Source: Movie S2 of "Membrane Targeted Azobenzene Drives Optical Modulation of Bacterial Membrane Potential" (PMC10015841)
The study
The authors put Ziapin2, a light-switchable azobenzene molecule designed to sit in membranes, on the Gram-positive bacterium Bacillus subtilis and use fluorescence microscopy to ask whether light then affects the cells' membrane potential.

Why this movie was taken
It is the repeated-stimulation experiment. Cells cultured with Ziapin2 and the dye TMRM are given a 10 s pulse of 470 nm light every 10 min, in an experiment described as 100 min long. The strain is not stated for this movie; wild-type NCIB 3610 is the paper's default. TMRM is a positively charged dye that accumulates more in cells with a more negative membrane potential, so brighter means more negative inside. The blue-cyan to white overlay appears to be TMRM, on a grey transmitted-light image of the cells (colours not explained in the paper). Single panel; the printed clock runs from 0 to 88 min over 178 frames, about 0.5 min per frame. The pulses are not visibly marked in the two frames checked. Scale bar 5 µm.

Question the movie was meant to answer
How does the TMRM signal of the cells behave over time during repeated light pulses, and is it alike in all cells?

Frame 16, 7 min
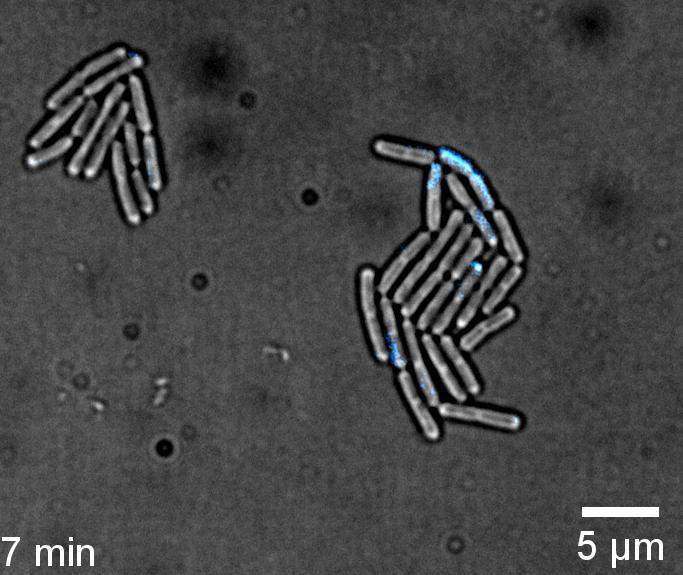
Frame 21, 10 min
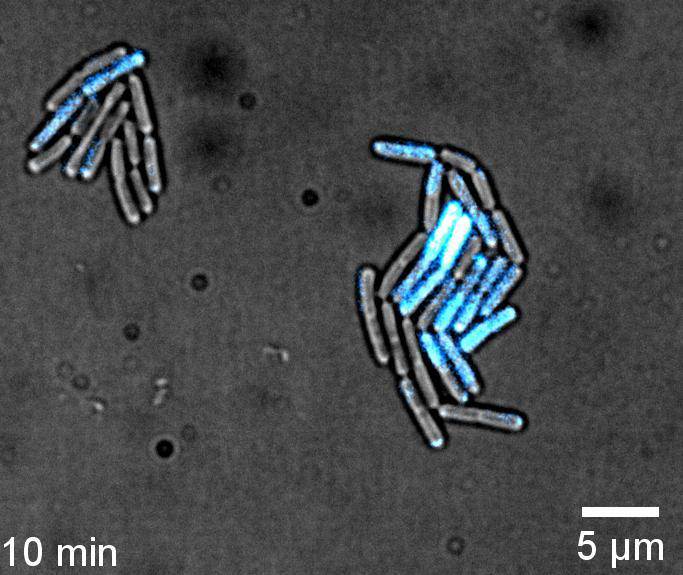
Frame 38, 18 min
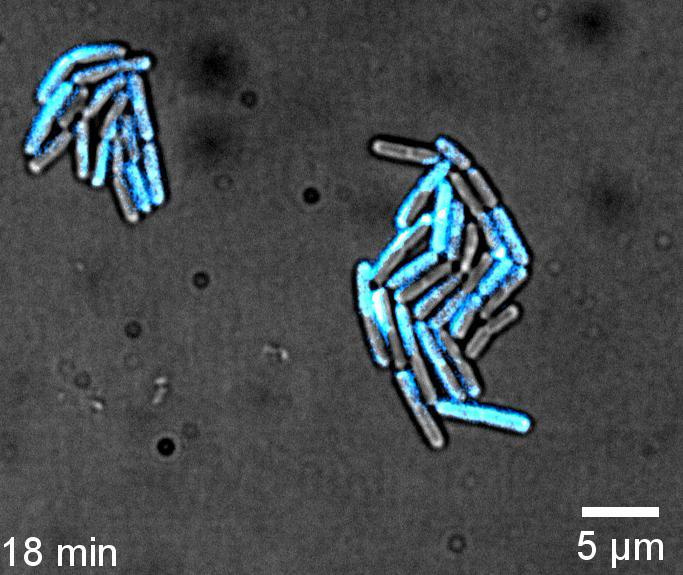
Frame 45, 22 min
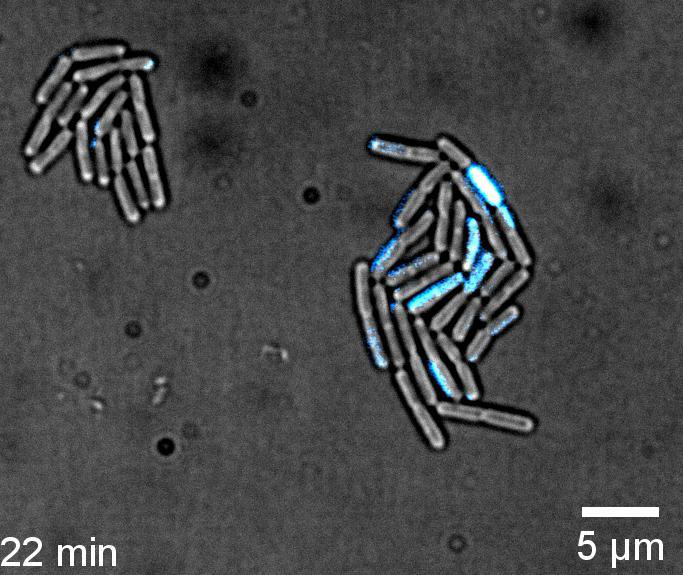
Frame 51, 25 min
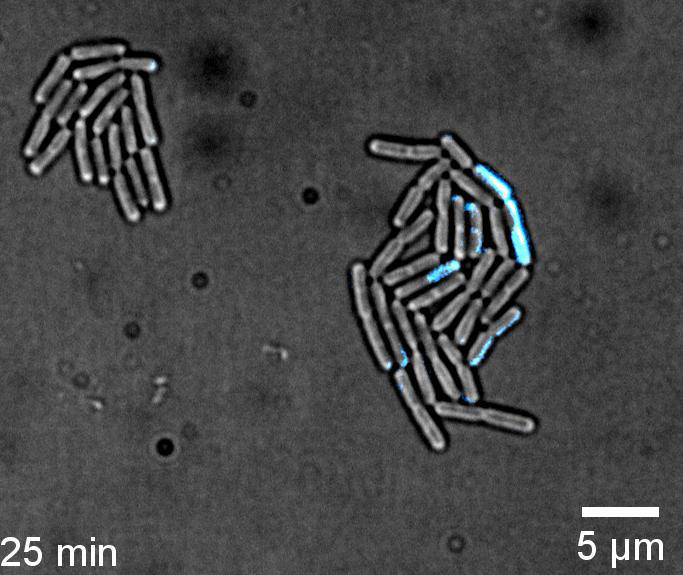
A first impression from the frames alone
Rods split into two electrical compartments before they look divided. TMRM fills one half of an apparently single rod with a sharp step near its middle, and the halves fill or empty at different times (about 7, 28, 39 and 55 min). A continuous bacterial cytoplasm should be isopotential, so the step probably marks a closed septum. TMRM may therefore report when sisters become electrically independent, before their outlines separate.

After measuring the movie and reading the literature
Joined sister bacteria change voltage dye signal separately
In six of six traced rods that look like one long bacterium, a voltage-sensitive dye at times filled only one half, usually with an edge near a pale mid-rod band, which suggests (but does not prove) two sealed sister cells still joined end to end.

What cannot be tested comes first: no membrane dye, division protein or photobleaching was recorded, so septum closure in these rods is inferred, and the movie cannot say when sisters become electrically independent.

What is seen: some long Bacillus subtilis rods carry dye signal in one half only. In rod A at frame 17 the halves read 83 and 338, with a 4-pixel edge. The bottom rod shows its lower half alone at frames 34-35 and its upper half alone at frame 38. Most of the examples first named are weaker: the flank pair already has a dark gap and the late leftmost pair is already kinked apart.

I traced six rods chosen by hand. They gave 41 step profiles, grouped into 27 events. With the pale mid-rod band located from the grey image alone, 26 of 41 profiles and 16 of 27 events fell within 4 pixels of it, against 19% for random positions; all six rods had at least two, and in four either half could be brighter. Halves differed by a median of 101 units, quarters within a half by 24. One rod in Movie S1 did the same.

Several results go against a strong claim. Eleven of 27 events were off the band. Nineteen of 41 profiles lay near the plain rod centre, and swapping fixed bands between rods gave up to 56%, above the 49% from each rod's own fixed band. So the edge is near mid-rod, and its exact match to each rod's band is not secure. The automated test was null. A dark gap later appeared near the boundary in two of six rods; the other four were not followed.

The likeliest reading is still finished sisters behind a closed septum, as this species often separates late (PMC13599486). I give it 0.75.

The overlay also behaves like a clipped difference over about three frames, while Movie S1 cells dim over minutes; Methods do not describe it. Brightness would then mean a recent rise, and a short delay between sisters would look all-or-none. 'Emptying' should not be read as fast voltage loss.

The paper prints half-lit rods in Fig. 5b without comment and plots colony averages only. What is left as new is small: a potential dye showing the two halves of unseparated rods changing separately, in six rods plus one. Its main use is a caution that outline-based segmentation can pool two cells.

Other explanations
1. Already separated cells touching end to end: true of the flank pair and the late leftmost pair; for the six traced rods at the early frames no dark gap is visible. About 0.12, and only a matter of degree from the preferred reading. 
2. Misregistration, growth, tilt or light from a neighbour: explains tip caps and edge stripes and probably some of the 11 off-band events, notably rod A frames 23-30 (inference); does not give an evenly lit full-width half with either half leading. About 0.08. 
3. Partial septum or slow dye spread: would give gradients; many edges are 3-6 px but some 9-20 px. About 0.04. 
4. Voltage step in one open cytoplasm: against cable properties of a 5 µm rod (established physics). About 0.01. 
5. Display processing: differencing cannot place an edge in a still rod but turns a short delay between sisters into all-or-none contrast. It affects size and timing, not location, so it adds to the explanation and does not replace it.

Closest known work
Nearest opened: PMC13599486 (passages): in B. subtilis separation begins after septum completion, so phase contrast often cannot show division; cytokinesis timed by a membrane label, with photobleaching. Same: sealed sisters inside rods that look undivided. Differs: no membrane-potential readout. Left as new: only that a potential dye shows the halves changing separately. 
PMC10015841 (source, opened): same movie, not discussed. 
PMC12021945 (searched inside): no passages on septum, division, single cells, TMRM or heterogeneity. 
PMC11928028 (title and abstract only): spiking of E. coli in biofilms. 
Title-and-abstract searches found no earlier report of the same thing; this is weak evidence of absence.

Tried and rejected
Automated segmentation: few usable rods, included the scale bar, not above its null. Cross-correlation registration: hit the search limit, discarded. Hand-windowed band test: replaced by an unconstrained band, which lowered 28 of 41 to 26 of 41. Flank pair and late leftmost pair as examples: rejected. Duplicate frames: none.

